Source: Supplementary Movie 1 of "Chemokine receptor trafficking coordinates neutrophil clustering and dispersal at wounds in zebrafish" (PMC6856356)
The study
The authors film neutrophils in living zebrafish larvae and ask how two chemokine receptors, Cxcr1 and Cxcr2, are handled inside these cells and how this relates to neutrophil migration.

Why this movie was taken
It is part of the basic description of the reporter lines, in neutrophils at steady state; no wound is mentioned. Neutrophils in the head of 3-day-old transgenic larvae are shown. Left panel: Tg(lyz:Cxcr1-FT); right panel: Tg(lyz:Cxcr2-FT). The lyz promoter drives expression in neutrophils. Each receptor is fused to a fluorescent timer (FT) made of two proteins: sfGFP (green), which matures in under 10 min and is quenched in acidic environments, and tagRFP (magenta), which needs over 1.5 h to fluoresce and is stable in acid. Green alone therefore marks young receptor, and magenta older receptor. Confocal imaging, one frame every 30 s, 31 frames (about 15 min in all); no clock is printed. Scale bar 20 µm.

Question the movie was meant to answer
Where in the neutrophils are the green and magenta signals of each receptor, and do the two receptors look alike or different?

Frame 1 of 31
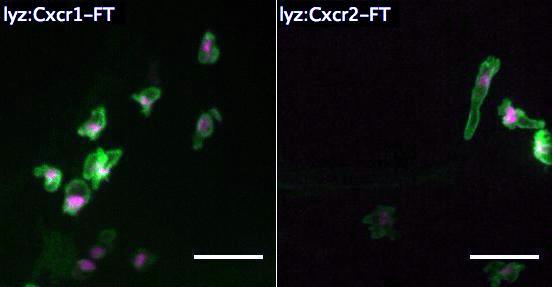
These neutrophils patrol the head of an unwounded larva, each carrying one of two chemokine receptors that in other work detect Cxcl8-family ligands and guide migration. Such receptors are made in the secretory pathway, delivered to the plasma membrane, and internalised, especially after ligand binding, then recycled or degraded in lysosomes. The timer asks where each receptor sits along this route: sfGFP without tagRFP marks young receptor, whereas tagRFP without sfGFP suggests older protein in an acidic compartment, where sfGFP is quenched.

Both receptors already show a similar split. In most Cxcr1-FT cells, sfGFP traces the cell edge and protrusions, while tagRFP is concentrated in a compact internal mass, probably endolysosomal. The elongated Cxcr2-FT cell, about 24 µm long, likewise has an sfGFP-lined surface and a small tagRFP cluster inside. The surface pool therefore looks mostly young, consistent with receptor leaving the membrane before tagRFP matures. Where both signals overlap inside, older receptor may lie in less acidic compartments, or separate pools may be superimposed.

Cells differ: a few dim Cxcr1-FT cells show mainly tagRFP, perhaps from lower recent synthesis or less surface receptor. Lobed and stretched shapes suggest motility, but one frame cannot establish movement or receptor trafficking.

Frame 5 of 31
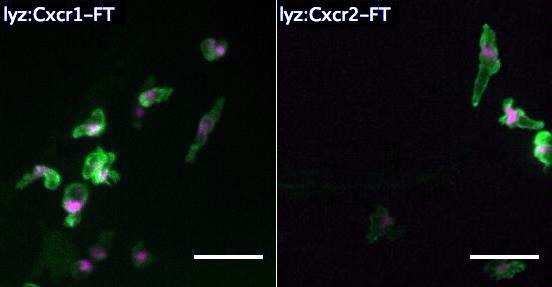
The neutrophils are crawling and reshaping without any wound, and they carry both receptor pools with them. In about 2 minutes the elongated Cxcr2-FT cell advances roughly 10 µm, its rear following its front, and its tagRFP cluster travels along inside. This confirms the motility that the first frame only suggested, although neighbouring Cxcr2-FT cells stay nearly in place.

Among Cxcr1-FT cells, one stretches from about 13 to over 20 µm. Another extends a process while its tagRFP mass shifts from the rounded body toward that process. The round cell with the large tagRFP mass pushes out a smooth, bleb-like lobe that then narrows and brightens. The lobe carries sfGFP but almost no tagRFP, suggesting that young receptor enters new protrusions with the membrane while older receptor stays in bulky internal compartments.

Both receptors keep the same split. Two minutes is far too short for tagRFP maturation, so these shifts probably reflect organelles moving with the cell, not receptor ageing.

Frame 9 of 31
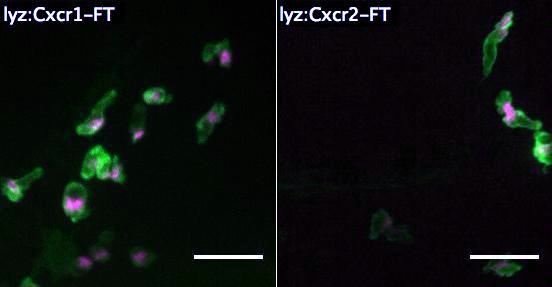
The neutrophils keep crawling by extending a front, moving their contents into it and pulling in the rear, and the tagRFP-bearing organelles take part in this cycle. In the Cxcr1-FT cell that had extended a process, the tagRFP mass moves into it within about a minute; the process widens and forks while the former rounded body thins into an sfGFP-lined tail. The Cxcr2-FT crawler turns and advances 8–9 µm in 2 minutes, and its tagRFP cluster moves from mid-cell to near the front. The older pool is therefore not confined to the bulky body, as I implied earlier: it can follow into an established protrusion. Probably these endolysosomes gather around the microtubule-organising centre, which in other work lies ahead of the nucleus in crawling zebrafish neutrophils.

Fresh protrusions still start without tagRFP: another Cxcr1-FT cell sends out a thin sfGFP-lined process about 8 µm long in roughly a minute. The stretched Cxcr1-FT cell shortens to about 14 µm by retracting its rear. Neither receptor's split changes.

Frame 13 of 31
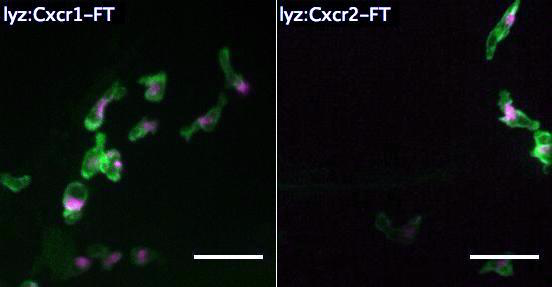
The neutrophils keep re-polarising, and the tagRFP-bearing compartments are repositioned each time. In the Cxcr1-FT cell that sent out a thin process in the last interval, the tagRFP mass draws out into a streak that enters the forward neck as the front spreads. A formerly two-lobed cell carries its tagRFP about 10 µm in 2 minutes, at the end opposite a narrowing sfGFP-lined tail. The Cxcr2-FT crawler keeps tagRFP in its forward half as its rear advances about 4–5 µm and its front reaches the edge of the view. A dim Cxcr2-FT cell shifts its tagRFP about 7 µm into a side arm. This fits organelles gathered near the microtubule-organising centre.

Forward placement is not fixed. A dim Cxcr1-FT cell starts with tagRFP at one tip, rounds up, then shows sfGFP at that tip and tagRFP at the other end, probably a polarity switch; its brighter sfGFP may partly be a focus change. The Cxcr1-FT cell that stretched and then shortened earlier now extends a thin process by about 4 µm within 30 seconds, lined with sfGFP but with almost no tagRFP. That is probably existing surface membrane reshaped by actin, too fast to require new receptor.

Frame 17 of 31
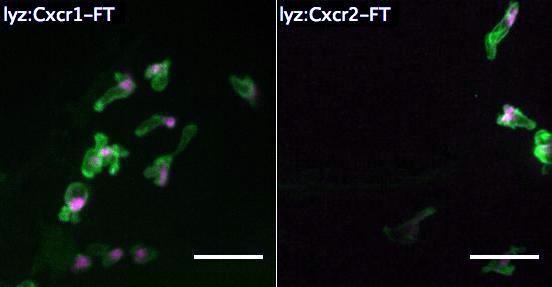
The thin process from the last interval becomes the new front of its Cxcr1-FT cell, and the older receptor pool follows it in. When the process first reaches out, its tip carries sfGFP only. The tagRFP mass then stretches into the neck, splits into two clumps and regathers in front, travelling about 20 µm in 2 minutes. That passage suggests a loose cluster of small compartments rather than one rigid body. The front then broadens and forks, while the old body trails as an sfGFP-lined bulb on a thinning tether, probably squeezed by rear actomyosin.

Other Cxcr1-FT cells agree. The cell whose tagRFP was drawn into a streak moves it about 10 µm into its front, leaving a narrow rear with an sfGFP-bright tip. The dim cell extends toward its tagRFP end, supporting the polarity switch I proposed.

The Cxcr2-FT crawler lies against the edge of the view, so its front cannot be followed. Its visible rear closes up by about 3 µm, then pushes out again by about as much in the last 30 seconds, with tagRFP still at the opposite end: perhaps the start of a reversal. Its neighbour barely travels yet shows the same split, so the split does not depend on rapid crawling.

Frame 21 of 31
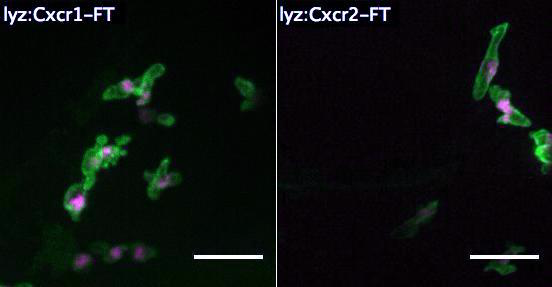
The elongated Cxcr2-FT cell has reversed: its former rear is now an sfGFP-lined front that advances about 12 µm in 2 minutes, and the older receptor pool follows late. tagRFP starts near the new rear, squeezes through a narrow waist and reaches mid-cell, so the front forms before these organelles arrive. Its Cxcr2-FT neighbour extends an sfGFP lobe toward it.

In Cxcr1-FT cells, the trailing bulb retracts about 12 µm in 2 minutes, its tether thickening as it merges back into the body. That supports rear contraction, and short prongs now surround a central tagRFP mass, as if no front dominates. A nearby cell draws tagRFP about 8 µm into a process that meets another neutrophil, although they may only overlap in projection. A tagRFP-free process also bridges the rounded cell and its larger neighbour; which cell made it is unclear. The slim cell's tagRFP reverses about 7 µm, away from its sfGFP-rich end, and dims. The formerly two-lobed cell has likewise lost its tagRFP from view since it ceased to advance, while its sfGFP edge stays as bright; that part probably left focus.

So tagRFP is not reliably in front for either receptor: its position follows each cell's recent polarity, while sfGFP keeps outlining the surface.

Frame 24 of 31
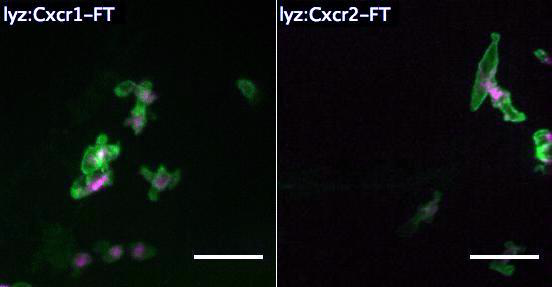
The tagRFP-bearing compartments again follow fronts that sfGFP marks first. The rounded Cxcr1-FT cell stretches as a tagRFP-free lobe appears beside its neighbour. Its older pool then draws into a streak and moves about 8 µm that way in 1.5 minutes, while the opposite end condenses into an sfGFP-bright cap, probably compacted rear membrane.

In the crossing pair, one cell's tagRFP squeezes about 7 µm past the other, leaving an sfGFP-lined rear. The other carries its tagRFP about 8 µm ahead of its shortening tail. The two masses stay separate, so nothing suggests exchange between the cells.

In the pronged cell, tagRFP enters one lobe and returns to the centre within about a minute, which fits competing fronts.

Cxcr2-FT behaves alike: the elongated crawler slows to about 4 µm while its tagRFP keeps moving forward, and its neighbour's tagRFP follows the earlier sfGFP lobe toward it. Neither receptor's split changes.

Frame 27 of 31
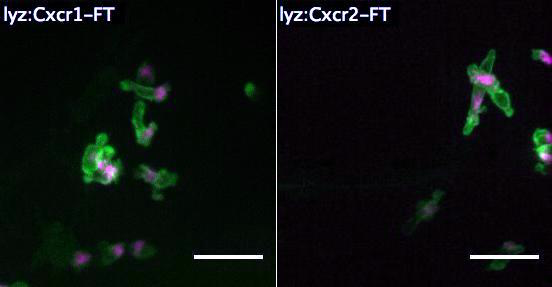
The neutrophils crawl past one another with no visible exchange of receptor pools, and each cell's tagRFP goes where its new polarity leads. The crossing Cxcr1-FT pair pulls apart, leaving two separate sfGFP-lined cells, each with tagRFP at its leading end, so their contact was transient or only an overlap in depth. In the pronged cell, tagRFP first spreads toward one arm, then shifts about 4 µm into the opposite lobe within 30 seconds while that arm shortens, as if one front lost the competition.

The Cxcr2-FT pair now crosses too, and their tagRFP masses overlap where they meet. The crawler's front advances about 7–8 µm with tagRFP behind it as its rear retracts, while the neighbour's tagRFP follows its sfGFP-lined front over the crawler. Another Cxcr2-FT neutrophil enters the view with an sfGFP-lined end ahead of its tagRFP.

A Cxcr1-FT cell showing mainly tagRFP appears within 30 seconds, probably entering focus, and faint sfGFP then shows around it. Some of the tagRFP-dominated cells I attributed to low synthesis or surface receptor may therefore be only partly in the imaged depth. Neither receptor's split changes.

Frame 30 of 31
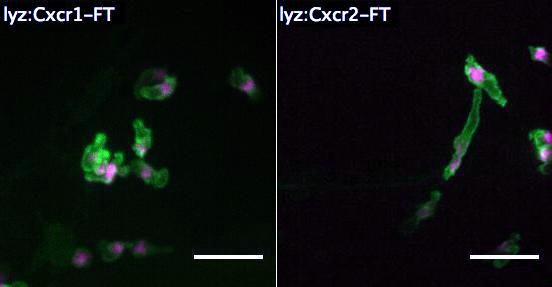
The Cxcr2-FT crawler disengages from its neighbour by moving its organelles forward and pulling in its rear, and each cell leaves with its own tagRFP mass. Its front advances about 14 µm in 1.5 minutes, roughly 9 µm/min, and its rear about 12 µm. The older receptor pool travels about 18 µm, elongating from mid-cell to just behind the sfGFP-lined tip. It outpaces the front, so it is relocated within the cell as well as carried along, perhaps through microtubule-organising centre repositioning or cytoplasmic flow. A long sfGFP-lined trailing body remains, almost free of tagRFP.

Cxcr1-FT cells behave alike: a bright cell sends out a small sfGFP lobe lacking tagRFP, and another shortens from the rear as its tagRFP advances about 5 µm. The formerly two-lobed cell, which had shown clear tagRFP before shrinking to an sfGFP-only spot, re-expands in the same place and shows tagRFP again within a minute. That is far too fast for loss and renewed maturation, so its tagRFP-bearing part probably left the imaged depth and returned. An isolated sfGFP-only profile therefore need not mean that a cell lacks older receptor.

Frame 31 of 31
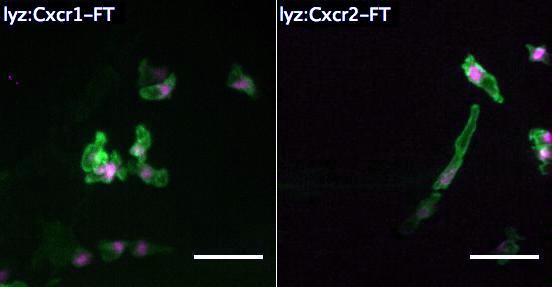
The Cxcr2-FT crawler now glides as a unit, with front protrusion and rear retraction matched. In 30 seconds its front, rear and tagRFP mass each advance about 4–5 µm, keeping the roughly 9 µm/min pace, and its length stays near 26 µm. The older pool no longer clearly outpaces the tip as it did before. It has drawn in from an elongated streak to a more compact, dimmer mass behind the sfGFP-lined front, so its trailing part has caught up and its forward shift was probably a brief repositioning. The rear has cleared the neighbour, which keeps its own tagRFP, and the front has nearly reached a dimmer neutrophil ahead.

In Cxcr1-FT, the cell that came into view showing mainly tagRFP now has a distinct sfGFP-lined flank beside the neutrophil it overlaps, and each has its own tagRFP. This supports partial focus, rather than missing young receptor, for that cell. Others barely move.

Across these 15 minutes, both receptors show young protein outlining the surface and older protein mainly in motile internal compartments. They therefore look alike at steady state, which does not show that ligand would make them traffic alike.

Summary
Neutrophils in the unwounded head crawl by extending a front, moving their contents forward and retracting the rear, carrying both age classes of receptor with them. Throughout, sfGFP outlines the surface and new protrusions, while tagRFP lies mainly in compact internal compartments, probably endolysosomes. From 0 to 4 min the Cxcr2-FT crawler advances with its tagRFP shifting forward; its front then reaches the edge of the view while its rear closes up until 7.5 min. From about 8 min that former rear becomes the new front, and by 10 min the cell is moving back the way it came, with tagRFP passing from its new rear to mid-cell. At 13 min it crosses a neighbour; by 14.5 min tagRFP has surged to the front, and at 15 min the cell glides at about 9 µm/min. Cxcr1-FT cells repeat this cycle: one moves tagRFP about 20 µm into a new front from 6 to 8 min, retracts its tail by 10 min, and shows competing prongs at 10–13 min. Other neutrophils barely move. These changes are too fast for tagRFP maturation, so they reflect moving organelles and membrane or focus changes, not receptor ageing.

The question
The movie answers this clearly for overall distribution, partly for compartment identity. Both receptors look alike: sfGFP lines the cell edge, protrusions and tails, whereas tagRFP is concentrated inside. Frames 1, 9, 21 and 31 show this in both panels; the elongated Cxcr2-FT cell in frames 21 and 31 and the pronged Cxcr1-FT cell in frame 21 are clearest. Much of the tagRFP-bright interior also carries sfGFP for both receptors, so it is not purely an acidic, sfGFP-quenched pool: older receptor may sit in less acidic compartments, young receptor in transit may lie beside it, or the surface above may overlap it. No organelle marker decides, and quenching could hide young receptor in acidic compartments. Three dim Cxcr1-FT cells stay tagRFP-dominated throughout, but such cells occur in both lines in the paper's fin-wound movie, so this is probably not receptor-specific. Focus also matters: one Cxcr1-FT cell loses its tagRFP from view and regains it within minutes. Subtle differences between receptors, or ligand-induced ones, remain untested.

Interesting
First, tagRFP compartments follow polarity changes: new fronts often form before they arrive, most clearly in the Cxcr2-FT reversal. Perhaps the microtubule-organising centre repositions after the front is chosen. I am confident of the order in several cells, but not of the mechanism. Imaging a centrosome marker and LysoTracker with and without nocodazole would test it.

Second, between 13 and 14.5 min the Cxcr2-FT crawler's tagRFP travels about 18 µm while its front advances about 14 µm. Rear contraction could drive cytoplasm forward, or motors could haul organelles. The surge is fairly certain but comes from one cell. Faster volumetric imaging with myosin or dynein inhibition would separate these.

Third, some rears form sfGFP-bright caps, as at 11.5 min. Receptor could accumulate there, or folded membrane could simply concentrate it. I favour folding, with low confidence. A ratio to a neutral membrane marker would decide.

